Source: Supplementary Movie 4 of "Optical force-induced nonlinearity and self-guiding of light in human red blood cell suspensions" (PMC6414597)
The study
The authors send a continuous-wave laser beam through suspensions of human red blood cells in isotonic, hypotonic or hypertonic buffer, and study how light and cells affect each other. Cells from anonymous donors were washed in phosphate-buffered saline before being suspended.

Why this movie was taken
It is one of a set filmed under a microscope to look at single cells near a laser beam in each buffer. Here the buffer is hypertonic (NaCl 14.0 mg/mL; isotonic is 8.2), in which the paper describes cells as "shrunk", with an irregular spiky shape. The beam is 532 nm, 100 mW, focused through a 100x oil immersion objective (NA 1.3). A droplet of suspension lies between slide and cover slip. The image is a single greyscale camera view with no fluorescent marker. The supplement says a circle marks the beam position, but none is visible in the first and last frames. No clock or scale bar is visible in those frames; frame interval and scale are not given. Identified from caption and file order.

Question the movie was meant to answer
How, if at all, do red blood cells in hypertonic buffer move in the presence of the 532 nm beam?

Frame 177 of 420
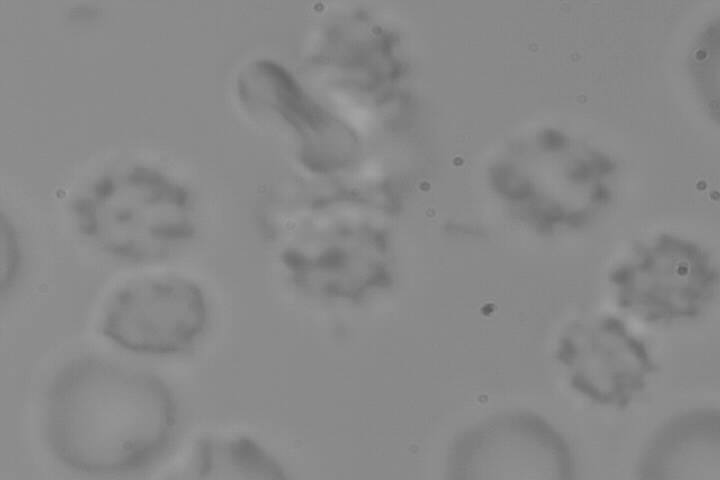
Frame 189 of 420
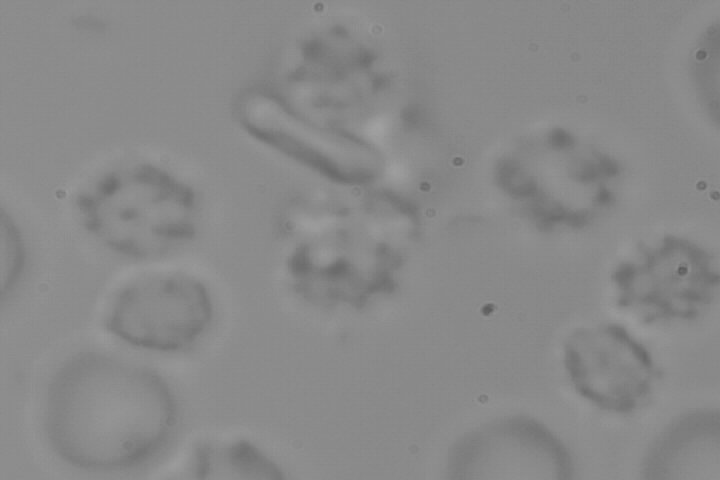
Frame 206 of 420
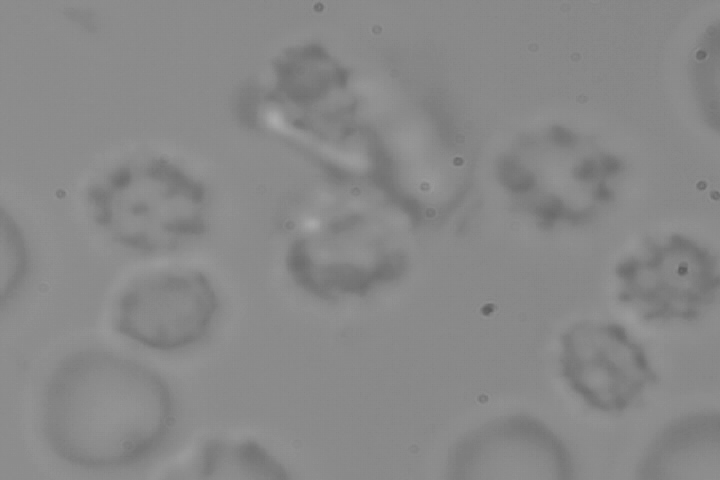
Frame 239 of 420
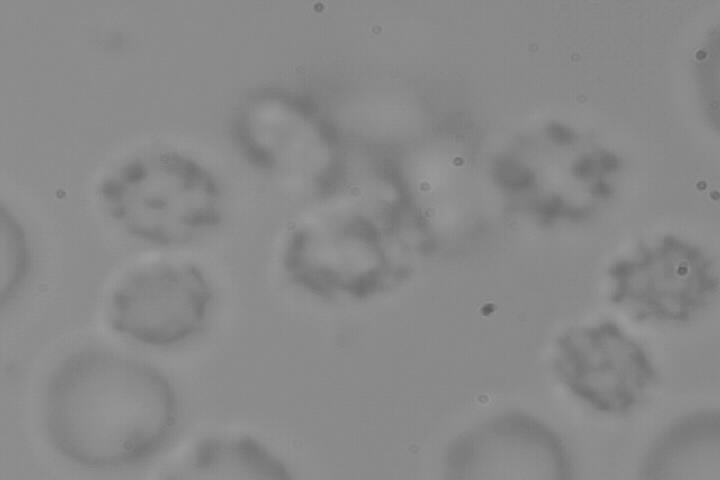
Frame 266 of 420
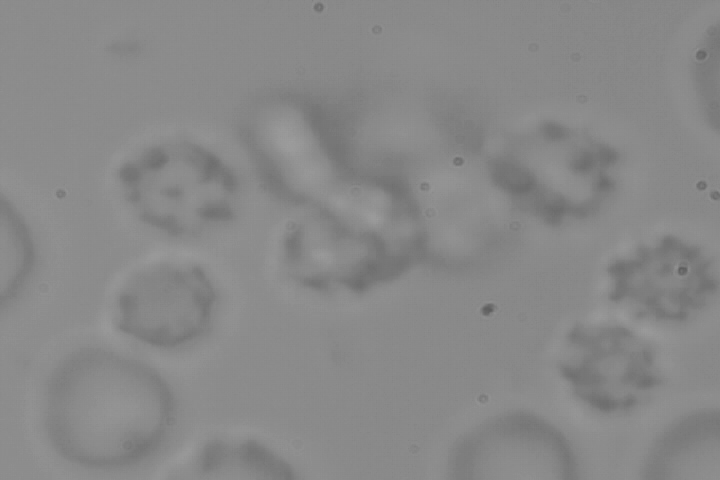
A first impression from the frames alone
Edge-on cells point toward a deeper gathering point, so the beam may not lie where they turn. Seen: three successive cells stand on edge with long axes slanted the same way. Extended inward, those axes pass within roughly a third of a cell diameter of where the bright spot later settles, about one cell diameter from the turning site. The first crenated cell fits less well. Inference: each disc plane contains the direction toward one point, as expected if the disc's inner end overlaps a vertical beam there. Inflow lifting a leading edge would instead tip a disc about the tangential axis and leave its visible long axis tangential. The notes place the beam where cells turn; this geometry suggests it lies deeper in the group. Crowding along one entry path could impose the same slant.

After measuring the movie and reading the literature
Slanted red cells cannot locate the laser beam
Red blood cells in this movie tip on edge with similar slants, and two of four such cells point at a later bright spot, but neither these slants nor the way cells drift fixes where the unmarked laser beam lies.

The tests that would locate the beam in this movie did not succeed, so the finding's inference is neither supported nor excluded. No recorded beam position exists.

Red cells in a focused beam are known to flip from flat to edge-on as optical torque turns the disc parallel to the light. The first reader asked whether the direction of such discs reveals where an unmarked beam lies, and placed it about one cell deeper than where cells turn.

The sight is partly real. Three cells stand on edge in succession near (300,130), sloping down to the right. Extended, 2 of these 3, or 2 of 4 counting an earlier cell, pass within a third of a cell of the later bright spot for most of their edge-on time. The spiky cell misses by 35-56 px while clearly edge-on and the first crenated cell by 78-88 px. Axis crossings scatter, and the bright spot tracks back, with two uncertain links, to the spiky cell itself. It is therefore a weak marker.

Could inflow show the beam instead? A fit to five tracks on four hand-chosen cells pointed to the turning site, but drift correction moved it to (354,119), and adding a fifth inbound cell to (321,176). Automated line fits recovered the marked beam within 8 px in early Movie 10, were 24-39 px off in two other windows, and in Movie 4 gave points between the turning site and the spot. A second scoring method was unreliable even where the beam is marked; in Movie 4 it mildly favoured the turning site early and the spot later. Change maps also miss marked beams. These results went against my first, confident placement at the turning site.

Other movies help little. Movie 3 has the same dust registration, and a cell over the proposed point stays quiet until about frames 121-151. That argues against a beam exactly there, provided the laser was not steered. In Movie 10, where the beam is drawn, some edge-on cells touch the circle, but seven hand-read axes lie a median 39 degrees off radial, close to the 45 expected by chance. Theory says a single beam does not fix the disc's direction about its axis.

I judge the beam nearest the turning site at about 45%, midway at 38% and nearest the spot at 17%. Seen: edge-on cells and their slants in this movie. Untested: beam position and the cause of the shared slant; crowding along an exit path is only a candidate. The paper passages and figures opened do not discuss disc direction.

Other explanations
1. Beam at P, discs pointing to it (the finding): for, 2 of 4 cells point there and models trap a disc through its rim, off centre; against, the other 2 of 4 cells, early inflow scores, and Movie 3's edge-on cell missing P by 126-135 px (assumes unsteered laser). About 17%.
2. Beam midway, near the discs' inner tips: for, the automated line fits, and edge-on cells at the circle rim in Movie 10; against, the fit mixes in expelled cells (inward 51 of 87 and 40 of 93 tracks in later windows). About 38%. This is a weaker form of the finding and is not excluded.
3. Beam at T: about 45%, evidence as above.
4. Crowding sets the slant: the exit path is about 37 deg and axes 25-62 deg. Untested.
5. Chance: a 28 px miss at 120 px has about 15% chance per random axis, and P was picked after seeing the cells.
6. Flow alone tips the cells: not separable here.

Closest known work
Nearest: PMC9867239 (opened): ray optics, NA 1.3, single beam; a flat red cell rotates until its plane is parallel to the beam, with no aligning torque about the beam axis. Same: turning on edge. Differs: isolated healthy cell, 1064 nm, no crowd. What is left as new: only whether discs outside the beam point at it, which is not shown here.
PMC13671685 (opened): simulated healthy cell held by its thick rim, centre off axis; eight-bumped cell held on axis with far weaker tilt stiffness. Differs: simulation, single cells.
PMC4792142 (opened): cells 'side-on' in dual tweezers; two beams.
Searches 26, 27, 30 and 31 returned no paper using edge-on axes to find a beam.

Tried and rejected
My first reading put the beam at T with high confidence. It rested on hand-chosen inbound tracks and change maps; both weakened under drift correction, automated tracking and marked-beam controls, so I withdrew it. Fit to all eight tracks moving more than 25 px: (254,239), unstable. The excluded lower-left cell misses P by 30 px and T by 97 px. Omitting the duplicate lower-left track gives (342,93). The automated fit for Movie 3 gives (321,226) then (366,163), not T. Movie 2 dust is shifted 13 px, so it cannot place this beam; there one edge-on cell misses the matching P by 227-241 px, another by 4-21 px, a third by 26-29 px. Automated grid tracks are not independent cells. Sheets 2 and 3 were saturated and unused. Movies 6, 8 and 9 were not opened.

